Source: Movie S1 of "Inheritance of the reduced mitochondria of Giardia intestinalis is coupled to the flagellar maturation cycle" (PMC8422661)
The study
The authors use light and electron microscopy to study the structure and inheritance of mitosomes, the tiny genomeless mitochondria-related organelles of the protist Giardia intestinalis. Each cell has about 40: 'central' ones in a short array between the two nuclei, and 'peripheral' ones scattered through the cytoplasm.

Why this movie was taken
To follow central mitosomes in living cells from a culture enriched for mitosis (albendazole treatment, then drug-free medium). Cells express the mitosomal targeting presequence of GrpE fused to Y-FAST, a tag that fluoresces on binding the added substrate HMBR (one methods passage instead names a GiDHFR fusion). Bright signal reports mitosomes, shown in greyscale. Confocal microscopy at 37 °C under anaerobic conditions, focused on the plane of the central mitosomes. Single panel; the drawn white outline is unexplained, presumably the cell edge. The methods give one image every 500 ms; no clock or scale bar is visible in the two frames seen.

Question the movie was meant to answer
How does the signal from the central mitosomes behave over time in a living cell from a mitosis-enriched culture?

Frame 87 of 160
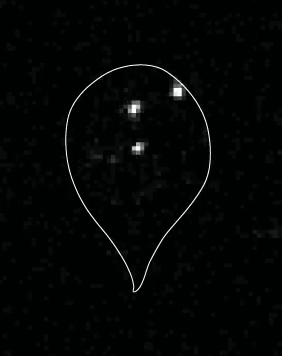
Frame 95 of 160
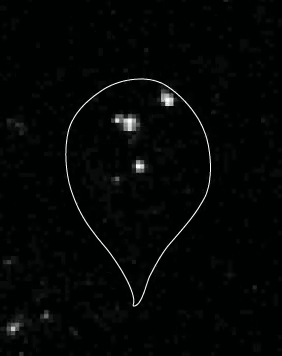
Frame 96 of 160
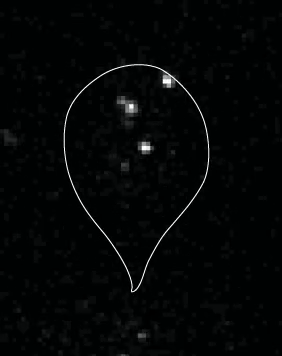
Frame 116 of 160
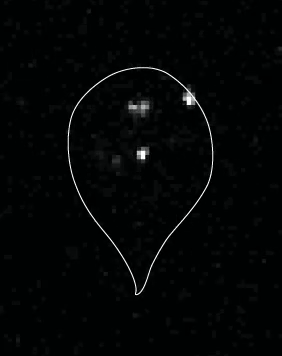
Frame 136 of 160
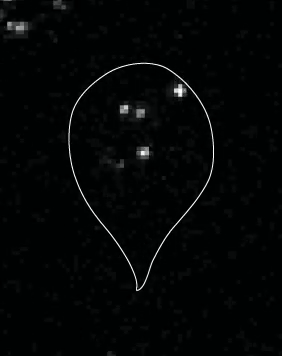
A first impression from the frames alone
One compact front central group becomes two lasting groups within about 35 s, while the focus behind it stays single. Seen: until about frame 87 the front group is one compact or elongated focus. A companion is clear at frame 91, distinct at 95, and sits beside the main group from about 105. The gap is about a quarter to a third of the original midline spacing for a long stretch, then about 60% by 150-160, with no lasting return. Known: in earlier work central mitosomes divide and partition with basal bodies in mitosis, while interphase mitosomes hardly move. Inference: this may be the start of partitioning of an existing cluster, caught live and faster than fixed cells would suggest. Nuclei, spindle and basal bodies are unlabelled, and a body roll that uncovers two overlapping clusters is not excluded.

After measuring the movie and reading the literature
Giardia's front mitosome group splits in two
In one living Giardia cell the front midline spot of mitosome signal becomes two spots that move apart until the movie ends; this is the event the source paper itself reports and illustrates.

The first reader's observation is correct, for 1 of 1 cells in the only live movie. What the file cannot test comes first: true 3D distance, whether this cell is in mitosis, what moves the organelles, and whether interphase cells do the same.

For the first half of the movie the front midline focus is one elongated spot. Around frames 86-90 it looks nearly round, a second spot appears at its front-left edge from about frame 91, and the pair then lies crosswise and widens. The fitted gap is 7.5-8.8 px before; a spot taken as single can give a similar value, so this does not show two hidden units. From about frame 101 the gap exceeds both controls, and it reaches about 27 px, 0.62 of the original front-to-rear distance. The rear focus stays single.

Could the cell merely have rolled? The rear, marginal and faint left spots lie almost on one line, so rolling about it would not change them. A rigid model fits the first, sideways step about as well as noisy simulated rigid data would; that step may be a roll. The late widening is different: the right unit misfits by 5.6-7.3 px against 1.5-3.3 px in simulations, and the left unit slides about 11 px along the line while the right stays. Total front signal is unchanged within error when the second spot emerges, though saturation makes earlier totals lower bounds. Against this reading, the front and rear dim late while the marginal spot does not, so focus or tilt changed just when roll is best excluded. Real separation is favoured at about 65%.

It is not a new finding. The source paper made the movie to show this, describes rare partitioning within an estimated 12-s window, and marks the same two spots in Fig. 1B. It leaves open segregation or division. The nearest earlier paper opened, PMC5377515, described prophase V-shaped sister arrays attached to basal bodies; PMC5142787 found the organelles immobile over 30 min. The source's fixed-cell model has the caudal flagella parting with their mitosomes; nothing in this movie tests that cause.

What remains is an axis change in one cell, possibly a roll, and a timing caution: two-spot panels in Fig. 1B span 55 s, but at the stated 500 ms per frame the split stage lasts only about 35 s. Speeds in seconds should not be relied on. No other movie opened is a live recording.

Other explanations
1) Rigid body roll uncovering two groups, alone: about 10%. For: rear, marginal and faint left spots are nearly collinear (25+72 vs 95 px), so roll about their line is invisible to them; the early step (perpendicular offset 22 to 37 px, along-line position little changed) fits a roll, and early rigid-fit errors are within simulated noise. Against: late-period fit failure and along-line shift; the large depth gap needed.
2) Roll or tilt first, then real movement or internal distortion, with a focus change: about 10%. Not excluded; it would make the apparent onset time wrong.
3) A mitosome entering the plane beside an unsplit focus, or a peripheral one drifting in: about 12%. For: small rise at onset (about 14%, within error). Against: no rise approaching the left unit's share; mitosomes reported immobile (PMC5142787).
4) Noise, saturation or overlay artefact: about 3%. The single-spot controls explain the pre-split fitted gap but not the later 12-28 px.

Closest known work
Nearest: PMC8422661 (opened; the source) - same cell, event and interpretation. In the text and figures I looked at, the gap curve, axis change and roll test do not appear; that is all that is left as new, and it is analysis of a reported event. PMC5377515 (opened passages): fixed cells, central mitosomes divide in prophase, often as a V of sister arrays, staying with basal bodies; steady in interphase; live movies of dividing cells supplied (not viewed). PMC5142787 (opened passages): mitosomes show no significant movement over 30 min; central complex motion restricted to ordered segregation. PMC3338651 (opened passages): live HaloTag labelling; no splitting in passages read. PMC4931700 seen in search only.

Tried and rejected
In-plane rotation: rejected. Pure rigid roll for the whole event: disfavoured by the late period only; the simulated control showed that early errors do not reject it. My earlier argument that separate shapes fit better in every period was dropped as proof, because they have more free parameters and early errors are within noise. Reading the pre-split elongation as two units: dropped, since a spot taken as single gives a similar fitted gap. Duplicate frames: none. Outline registration not used. A check and failed a check superseded by a check. Figure-to-frame matching was convincing only for the last panel.

